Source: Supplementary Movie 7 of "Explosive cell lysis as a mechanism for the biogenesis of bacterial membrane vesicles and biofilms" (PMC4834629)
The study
The authors film live biofilms of the rod-shaped bacterium P. aeruginosa to investigate where extracellular DNA, cytosolic proteins and membrane vesicles outside the cells come from. Many of the films are of interstitial biofilms, which grow between a coverslip and a slab of nutrient medium set with gellan gum, typically imaged after 4–6 h at 37 °C.

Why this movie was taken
It is part of the basic description of membrane material in a live interstitial biofilm. The strain is PAK; no mutation or added stress is mentioned for this movie. The medium contains FM1-43FX, a lipophilic dye that stains membranes (shown green). It is a single panel, imaged by widefield fluorescence (DeltaVision OMX, conventional mode), not super-resolution. The printed clock, in minutes and seconds, runs from 00:00 to 00:58 over 59 frames, about 1 s apart. Scale bar 5 µm.

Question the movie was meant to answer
Where is membrane-stained material found in a living interstitial biofilm, and does its position change over about a minute?

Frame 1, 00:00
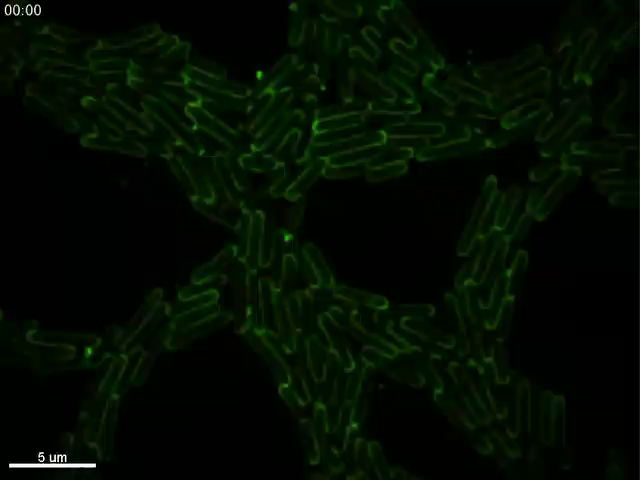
Pseudomonas aeruginosa is living here as a thin biofilm squeezed between glass and gellan medium, its rods packed side by side into rafts that join into a branching network around cell-free gaps. In such interstitial biofilms, cells are known to pull themselves along with type IV pili, favouring aligned, cohesive trails; a single frame cannot show whether these cells are moving.

Each rod is enclosed by a Gram-negative envelope of inner and outer membrane. FM1-43FX fluoresces once it inserts into lipid, probably labelling mainly the exposed outer membrane, so cells appear as outlined rods with dim interiors. Brighter stretches at poles and contacts may simply be where neighbouring envelopes overlap, since widefield imaging cannot separate them.

Membrane material is also concentrated in a few compact, intense spots: one beside cells at the narrow central junction, one at the upper raft's edge and one in the lower-left branch. These are probably vesicles, vesicle clusters or membrane debris, though dye aggregates or attached blebs remain possible. Vesicles could arise by outer-membrane blebbing or from fragments of lysed cells, and this frame does not distinguish them. Most outlines look intact, and the following minute will test whether the spots stay anchored or move.

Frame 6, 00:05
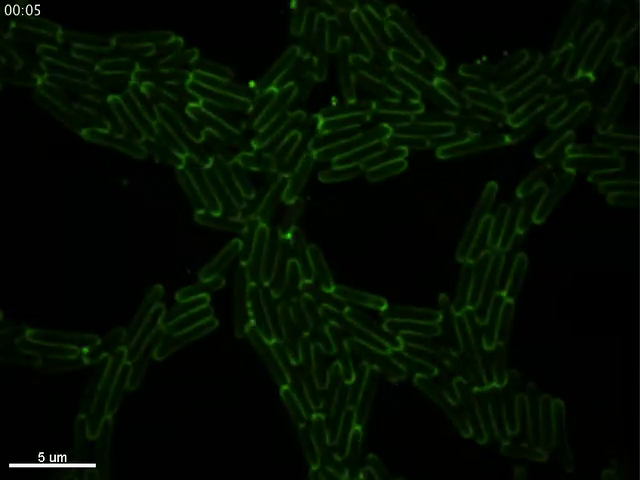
The biofilm is actively rearranging, which settles the earlier question: these rods are moving. Over five seconds neighbours slide along one another by a fraction of a cell length, and rods at the narrow junction shift into the space between the upper raft and the descending branch. Neighbours move in different directions while a speck in the left gap does not move at all, so stage drift cannot explain this. Type IV pilus-driven twitching is the likely motor, with cell-cell contacts passing the pull through the raft.

Below the junction, two abutted rods hold a row of three or four membrane-rich beads, about 1.2 µm long, along their shared edge. These are probably vesicles squeezed between envelopes; plain envelope overlap would give a continuous line.

The brighter spots differ in mobility. Those at the junction and in the lower-left branch stay beside their cells, suggesting attachment or trapping. The spot at the upper raft's edge shifts about 0.7 µm, perhaps carried by its neighbours, and a smaller one between the upper rafts moves about a micrometre. Faint specks in the upper-right gap also change position, as loosely held vesicles might.

No cell visibly bursts or blebs, so vesicle origin remains open. The sharper outlines reflect image quality or focus, not added membrane.

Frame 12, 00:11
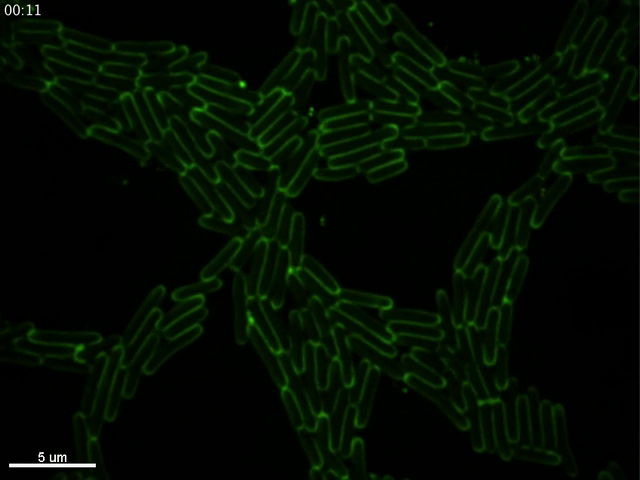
The cells gather trapped membrane material into a tighter package. The row of beads between two rods below the junction shortens from 00:08, its upper beads disappearing as the lower end brightens, and by 00:10 it is one compact, bright spot. Neighbouring outlines grow sharper over the same seconds, so defocus does not explain the merging. This spot is therefore most likely a cluster of vesicles, probably swept together as its neighbours slide.

At the junction, the other spot first rides about 0.7 µm on the lower pole of a rod advancing from above. Between 00:08 and 00:09 it leaves that pole, drops about 0.8 µm onto the top of the rod below, and ends about 2 µm from its position at 00:05. Cells carry it, then let it slip between poles. The lower-left spot stays beside its cells.

The spot at the upper raft's edge jumps away and back by up to about half a micrometre per second, which weakens my suggestion that neighbours carried it. It is probably loosely tethered, perhaps by matrix or pili. Its brief doubling could be two particles or motion during acquisition.

Smaller particles between the upper rafts and in the central gap shift by a micrometre or more, while a speck in the left gap stays put, probably stuck to glass or gellan. No cell visibly releases any of this material.

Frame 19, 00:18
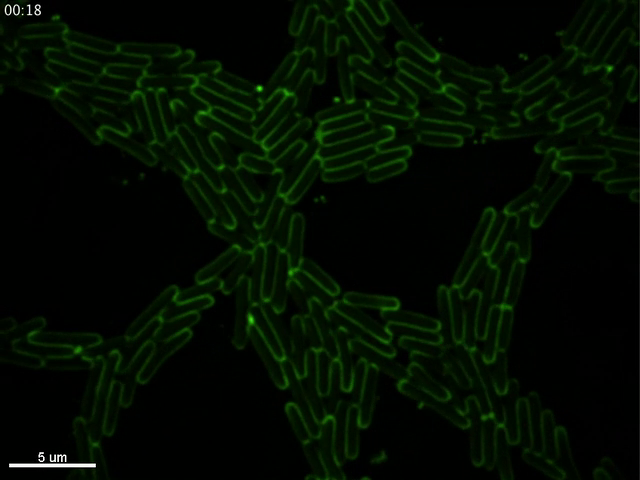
The upper-left raft keeps creeping toward the junction, with rods advancing by roughly half a micrometre. In the lower-left branch, one rod slides toward the junction while its neighbour slides away, each by about 0.7 µm. Such counter-sliding argues for individual cell propulsion, probably type IV pili, over bulk flow.

The membrane spot at the upper raft's edge ends about 1 µm further along the raft's direction while still jittering. I dismissed carriage by neighbours too readily: a loose tether to the moving raft would explain both motions. Its repeated doubling could mean a tumbling pair, but several other mobile particles also look doubled, so motion between exposures is a serious alternative.

The two spots beside the junction hold their places, as does the left-gap speck, while particles in the upper-right and central gaps keep shifting. A loose membrane cluster drifts further into the lower gap, having come from beyond the field's edge, so its source is unseen. No cell visibly bursts or blebs.

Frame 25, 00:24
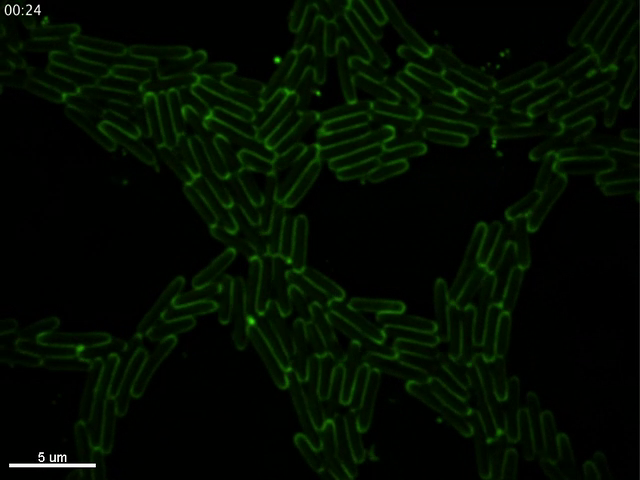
The spot from the upper raft's edge now behaves as a separable particle: it jumps about 1 µm in one second, then moves more slowly and settles beside a rod of the neighbouring arm, roughly 2 µm from its start. The raft's own advance of about 0.6 µm cannot account for this, so my tether to the moving raft was either wrong or temporary; the spot probably sticks, lets go and is caught again by surfaces or matrix.

A smaller particle or pair roams about 2 µm within the pocket between the upper rafts and back again, as diffusion in confined fluid could produce.

Cells still hold the lower junction spot and the lower-left spot. The other junction spot stays put until the rods around it shift, then moves about 0.7 µm up between their poles, consistent with dragging or squeezing. Counter-sliding continues in the lower-left branch. No cell visibly lyses or sheds membrane, so these movements reflect redistribution of existing material.

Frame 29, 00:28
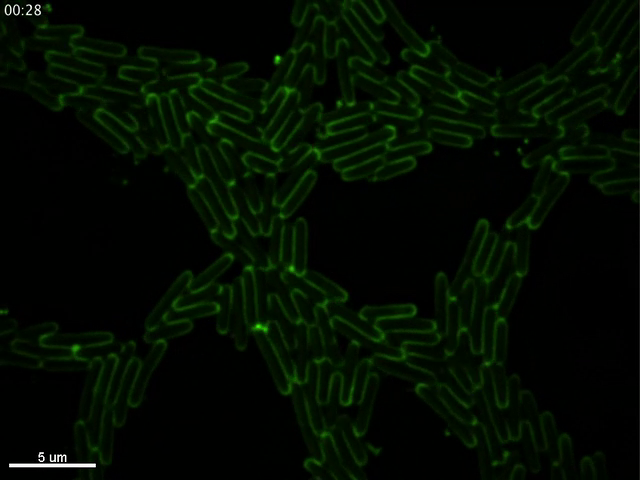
Cell movement is now reshaping membrane material as well as relocating it. As the rod above it slides about 0.7 µm deeper into the branch, the lower junction spot moves with its pole by a similar distance. Within a second, between 00:24 and 00:25, this spot opens from a compact point into an elongated, lumpy patch lying across the pole of the rod below, and it stays so through 00:28. Such persistence beside sharply outlined cells argues against motion blur. This is the material that was gathered from a row of beads at about 00:10, so it is probably a vesicle cluster being squeezed and spread out again between envelopes; a single rigid dye aggregate would not gather and reopen in this way.

The other junction spot descends about 0.4 µm among its rods, reversing its earlier rise, so it follows local cell traffic. The stray particle stays caught beside the neighbouring arm. A pocket particle probably shifts over 1 µm to the raft below, and particles in the upper-right gap keep scattering. No cell visibly bursts or blebs, so the cluster's origin remains unknown.

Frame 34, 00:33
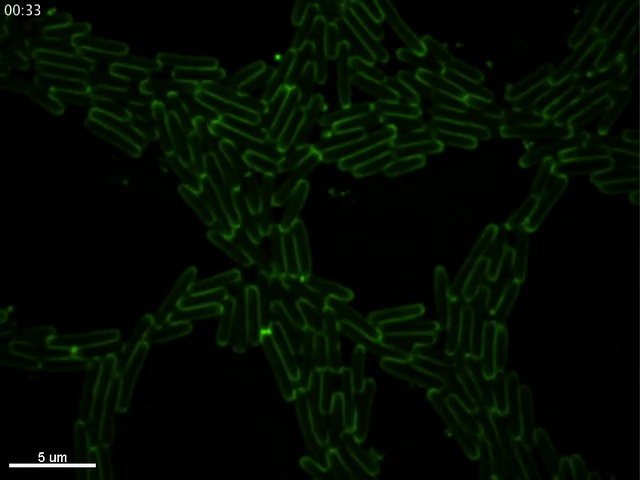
Cells are passing the lower junction's membrane cluster from one neighbour to another. The rod above slides about 1 µm further into the branch and its pole moves past the material, while the cluster moves only about 0.3-0.4 µm, matching the rod below. I linked it too firmly to the upper rod's pole; it now seems held mainly at the lower rod's pole. It persists as a two-lobed bar, so it could be two adhering vesicles or clusters now resolved side by side, as well as one sheared remnant.

The other junction spot descends about 0.8 µm with the paired rods above it and dims, probably by leaving focus or being covered. A left-arm rod swings flatter as cells crowd its tip, so pushing may supplement pilus pulling.

A loose group of particles becomes visible in the central gap and shifts from second to second, as untethered vesicles might. The particle beside the neighbouring arm and the lower-left spot stay held. No cell visibly lyses or blebs.

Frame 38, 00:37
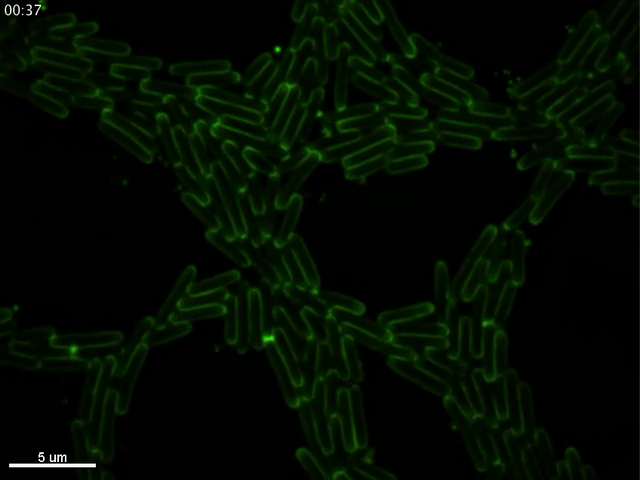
Pulling and packing inside the network continue to carry trapped membrane material along. At the junction, the paired rods tilt and slide about 1 µm toward the right-hand arm, and the spot at their lower poles travels with them. It stays clearly dimmer than at 00:31, so it is probably still partly covered by the poles or out of focus, although some loss of material cannot be excluded. The two-lobed cluster advances only about 0.4 µm, as does the rod below it, supporting attachment at that rod's pole. In the descending branch, overlapping edge rods shift into end-to-end order within about a second, then creep; such steps could reflect sudden release of pilus tension.

A bright bar emerges at a pole contact in the right-hand arm, where fainter signal was already present. Envelope overlap or trapped vesicles could explain it, so it is not evidence of membrane production.

The stray particle still jitters by a few tenths of a micrometre, suggesting a slack tether rather than firm adhesion. The central-gap group changes arrangement and disperses, favouring loosely associated particles. No cell visibly lyses or blebs.

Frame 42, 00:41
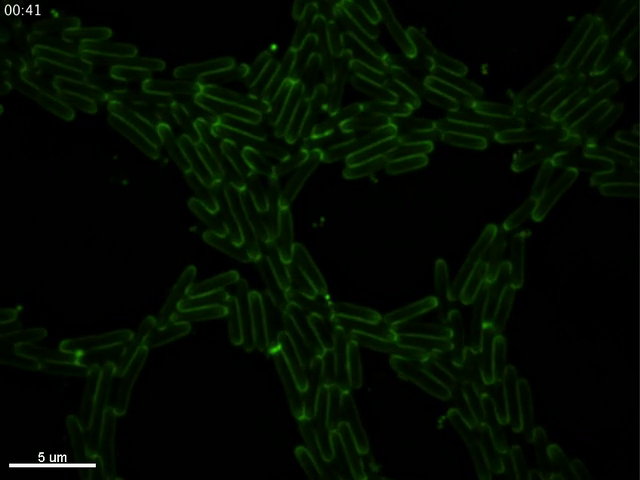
Cell traffic is now pushing trapped membrane material out of the junction. As the rods above slide about 0.8 µm toward the right-hand arm, the spot at their lower poles emerges at the edge of the central gap. It looks like a small cluster at 00:40, then a short chain of beads. I had treated it as one object; it is more likely several adhering vesicles or fragments, although motion during acquisition could exaggerate their number. The two-lobed cluster advances about 0.7 µm with the lower rod's pole and tilts, further supporting attachment there.

Above the junction, a tilted rod snaps into end-to-end alignment with its neighbour between 00:39 and 00:40, consistent with released pilus tension or pushing. In the pocket between the upper rafts, bright material now lies along a rod edge, probably particles pressed there as cells close in.

The stray particle stays tethered, while gap particles keep rearranging. No cell visibly lyses or blebs.

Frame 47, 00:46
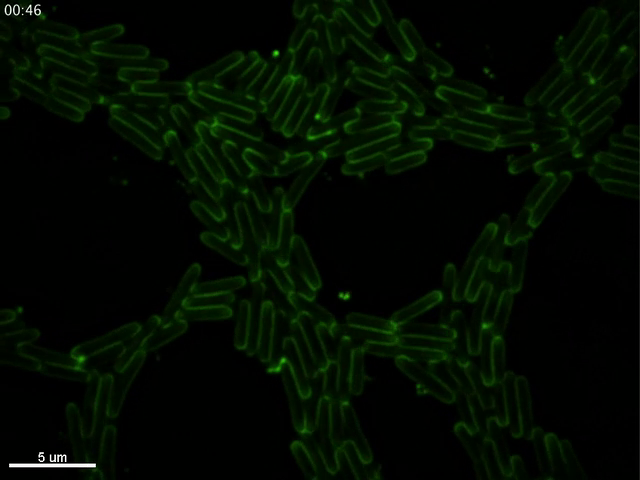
Cell traffic has now set a membrane cluster loose. Between 00:42 and 00:43 the paired rods above the junction draw back about half a micrometre, leaving behind the beaded material at their poles, and by 00:44 a clear gap separates them. The cluster moves about 1 µm as it comes free, then steps about half a micrometre per second in the central gap, returning on itself. Its two or three lobes stay together, which favours several adhering vesicles or fragments, perhaps on a slack matrix tether, although motion during acquisition may add to the lobe count. I described it as being pushed out, but the final separation came from the rods withdrawing.

The lower junction cluster is carried about 1 µm further into the branch and changes from a bar to a kinked strand, one end at a rod's pole and the other trailing. This favours soft or chained material pulled between contacts.

The lower-left spot stays with its cells, and the stray particle shifts only a few tenths of a micrometre. One small particle leaves the middle of the central gap toward its edge by 00:43, while others keep shifting beneath the raft above the gap and near the gap's lower side. No cell visibly lyses or blebs, so this is release of existing material rather than vesicle formation.

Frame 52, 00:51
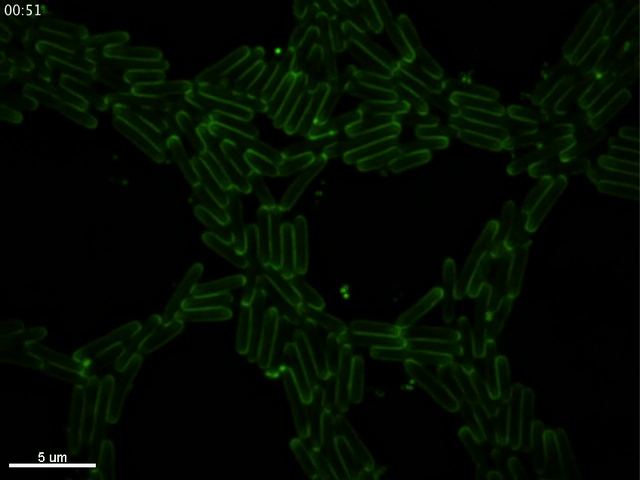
The freed membrane cluster behaves as a small, tumbling aggregate. Its lobes, from one to about four, change from side-by-side to stacked and back within seconds, while the whole cluster steps about 0.4-0.7 µm each second. It covers a zone only about a micrometre across, so it ends this stretch less than 0.3 µm from where it was at 00:46. That confinement suits adhering vesicles or fragments on a slack matrix tether, although a few seconds of hindered diffusion could look the same. Beneath the right-hand arm, a looser group roams about 2 µm from a rod and partly returns by 00:51. Smaller particles in the central gap keep wandering beside the raft above it.

Above the junction, an oblique edge rod swings into parallel packing between 00:48 and 00:49, then changes little. This fits a sudden release of pilus tension, or pushing by neighbours. The kinked lower cluster flattens into a beaded row about a micrometre long as a neighbouring rod's pole approaches, favouring a flexible chain. Between right-arm rods, the bright bar breaks into beads and stays as a spot after the poles slide past each other, making trapped vesicles likelier there than simple envelope overlap. The stray and lower-left spots remain held, and no cell visibly lyses or blebs.

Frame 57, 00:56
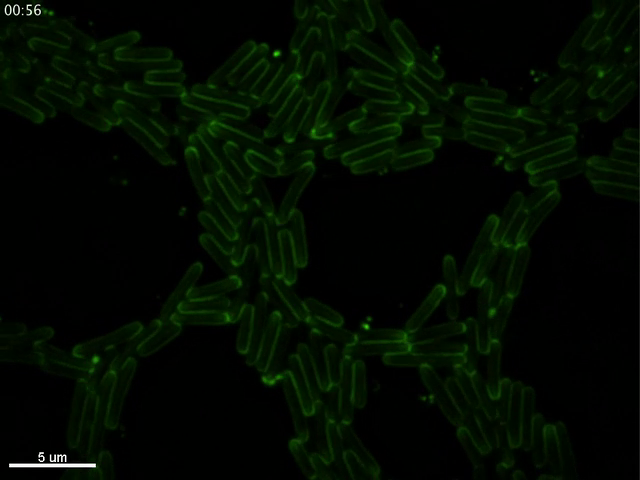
The freed membrane cluster has broken away from its resting place. After a 1 µm step at 00:52, it jumps about 2.3 µm across the fluid between 00:53 and 00:54 and comes near the horizontal arm, where it still moves 0.4-0.7 µm per second while closing on the cells. The slack tether I proposed either failed or was never there. Diffusion explains a step of this size for a submicrometre aggregate, and contact with cell surfaces or matrix probably slows it again. Its main lobes stay grouped, so they probably adhere to each other more firmly than to their surroundings, though their number and brightness change.

Cells keep carrying other material. The lower-left spot shifts about 0.5 µm among its rods, the pocket's bright spot descends about 0.6 µm with a rod pole, and the lower beaded row still lies across its cells' poles. The upper-left raft advances about 0.6 µm toward the junction.

A beaded group becomes visible beside rods of the upper-right raft, while a small particle pair wanders along the left gap's edge. Neither has a visible cellular source, and no cell visibly lyses or blebs.

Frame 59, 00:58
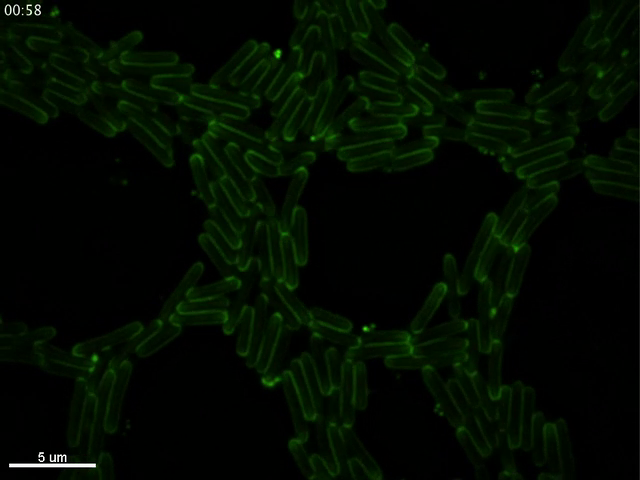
Cells are still capturing, dragging and separating membrane material as the movie ends. The particle pair from the left gap moves about 1.3 µm by 00:57 and lies against rods above the junction at 00:58, consistent with diffusion followed by sticking. The freed cluster now shifts only about 0.1 µm per second beside the horizontal arm, far less than in open fluid, so cells or matrix have probably caught it, while its fainter lobe still rearranges. As rods of the central raft slide about 0.6 µm toward the right-hand arm, the L-shaped material in the pocket resolves into a compact spot and a fainter patch, probably because it is pulled apart between poles.

Above the junction, a tilted rod slides down until its pole meets the rod below, and the contact brightens. Here envelope overlap suffices, without new membrane.

Over the minute, membrane material outside the cells was trapped at poles and edges, loosely held, or roaming the gaps, and cell traffic and probable diffusion moved it between these states. No cell visibly rounded up, lysed or blebbed, so this movie shows redistribution and leaves its origin open.

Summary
*P. aeruginosa* lives here as cohesive rafts of rods joined into a network. The rods slide along and against one another throughout, probably by type IV pilus twitching, with pushing where they crowd. FM1-43FX outlines their envelopes and also marks compact extracellular membrane material, probably vesicles, vesicle clusters or lysis remnants.

By 00:11, some of this material travelled with cells, some stayed held, and some wandered in the gaps. Below the junction, a row of beads between two abutted rods drew together into one compact spot between 00:08 and 00:10. By 00:24, a particle from the upper raft's edge had crossed to a neighbouring arm, where it stayed to the end. At 00:25 the compact spot opened again into a bar between poles; moving rods then carried it down the branch, where it became a beaded row. Between 00:42 and 00:44, withdrawing rods left a second cluster in the central gap. It moved about within a micrometre or so, jumped about 2.3 µm between 00:53 and 00:54, and was nearly still beside another arm by 00:58. Cell traffic and probable diffusion thus redistributed existing material. No cell visibly rounded up, lysed or blebbed.

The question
The movie answers this clearly for micrometre-scale location and movement. Membrane stain lies in the envelope of every visible rod and in bright extracellular material at poles, squeezed between cells, along raft edges and in the gaps. Positions do change within a minute: compare the upper-edge particle at 00:18 and 00:33, the lower junction cluster at 00:05, 00:18, 00:33, 00:46 and 00:58, and the freed cluster at 00:46 and 00:58. One left-gap speck stays fixed from 00:05 to 00:58, and a second stays fixed after appearing beside it at 00:37, so mobility varies and stage drift is not the cause of the movement.

The movie only partly identifies the material: widefield images cannot separate single vesicles from clusters, debris or dye aggregates. In the study's super-resolution film of the same strain and dye, vesicles form beaded chains and lie squashed between cells, which makes vesicles the likeliest reading of the bead rows here. This movie does not show where the material came from.

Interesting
1. Cells gather, reopen and transport membrane clusters. The lower junction material went from beads to a compact spot, a bar and a beaded row, and moved about 3.7 µm between 00:18 and 00:58. It was held mainly at the lower rod's pole, then lay largely against the rods following behind. Twitching could spread vesicle cargo. Transport is clear; its function is speculative. Test: track clusters in *pilA* and *pilT* mutants.

2. The lower beaded row held together for over ten seconds while being bent, so its parts probably stick to each other. The freed cluster's lobes also stayed grouped through a 2.3 µm jump, but their number and brightness changed and motion during acquisition could create some of them, so its cohesion is likely rather than certain. DNA or polysaccharide might be the linker. Test: stain extracellular DNA, apply DNase or matrix-degrading enzymes, and use faster super-resolution imaging.

3. Rods near the junction snapped into new alignments within about a second (00:39–00:40, 00:48–00:49). In single cells on surfaces, pilus-driven slingshots run about 20 times faster than steady pulls (PMC4263163), so sudden release of pilus tension is plausible, but neighbour pushing could do the same. The realignment is fairly certain, its cause not. Test: film labelled pili at higher frame rate, and compare *pilT* or *pilU* mutants, which do not twitch (PMC12607626).

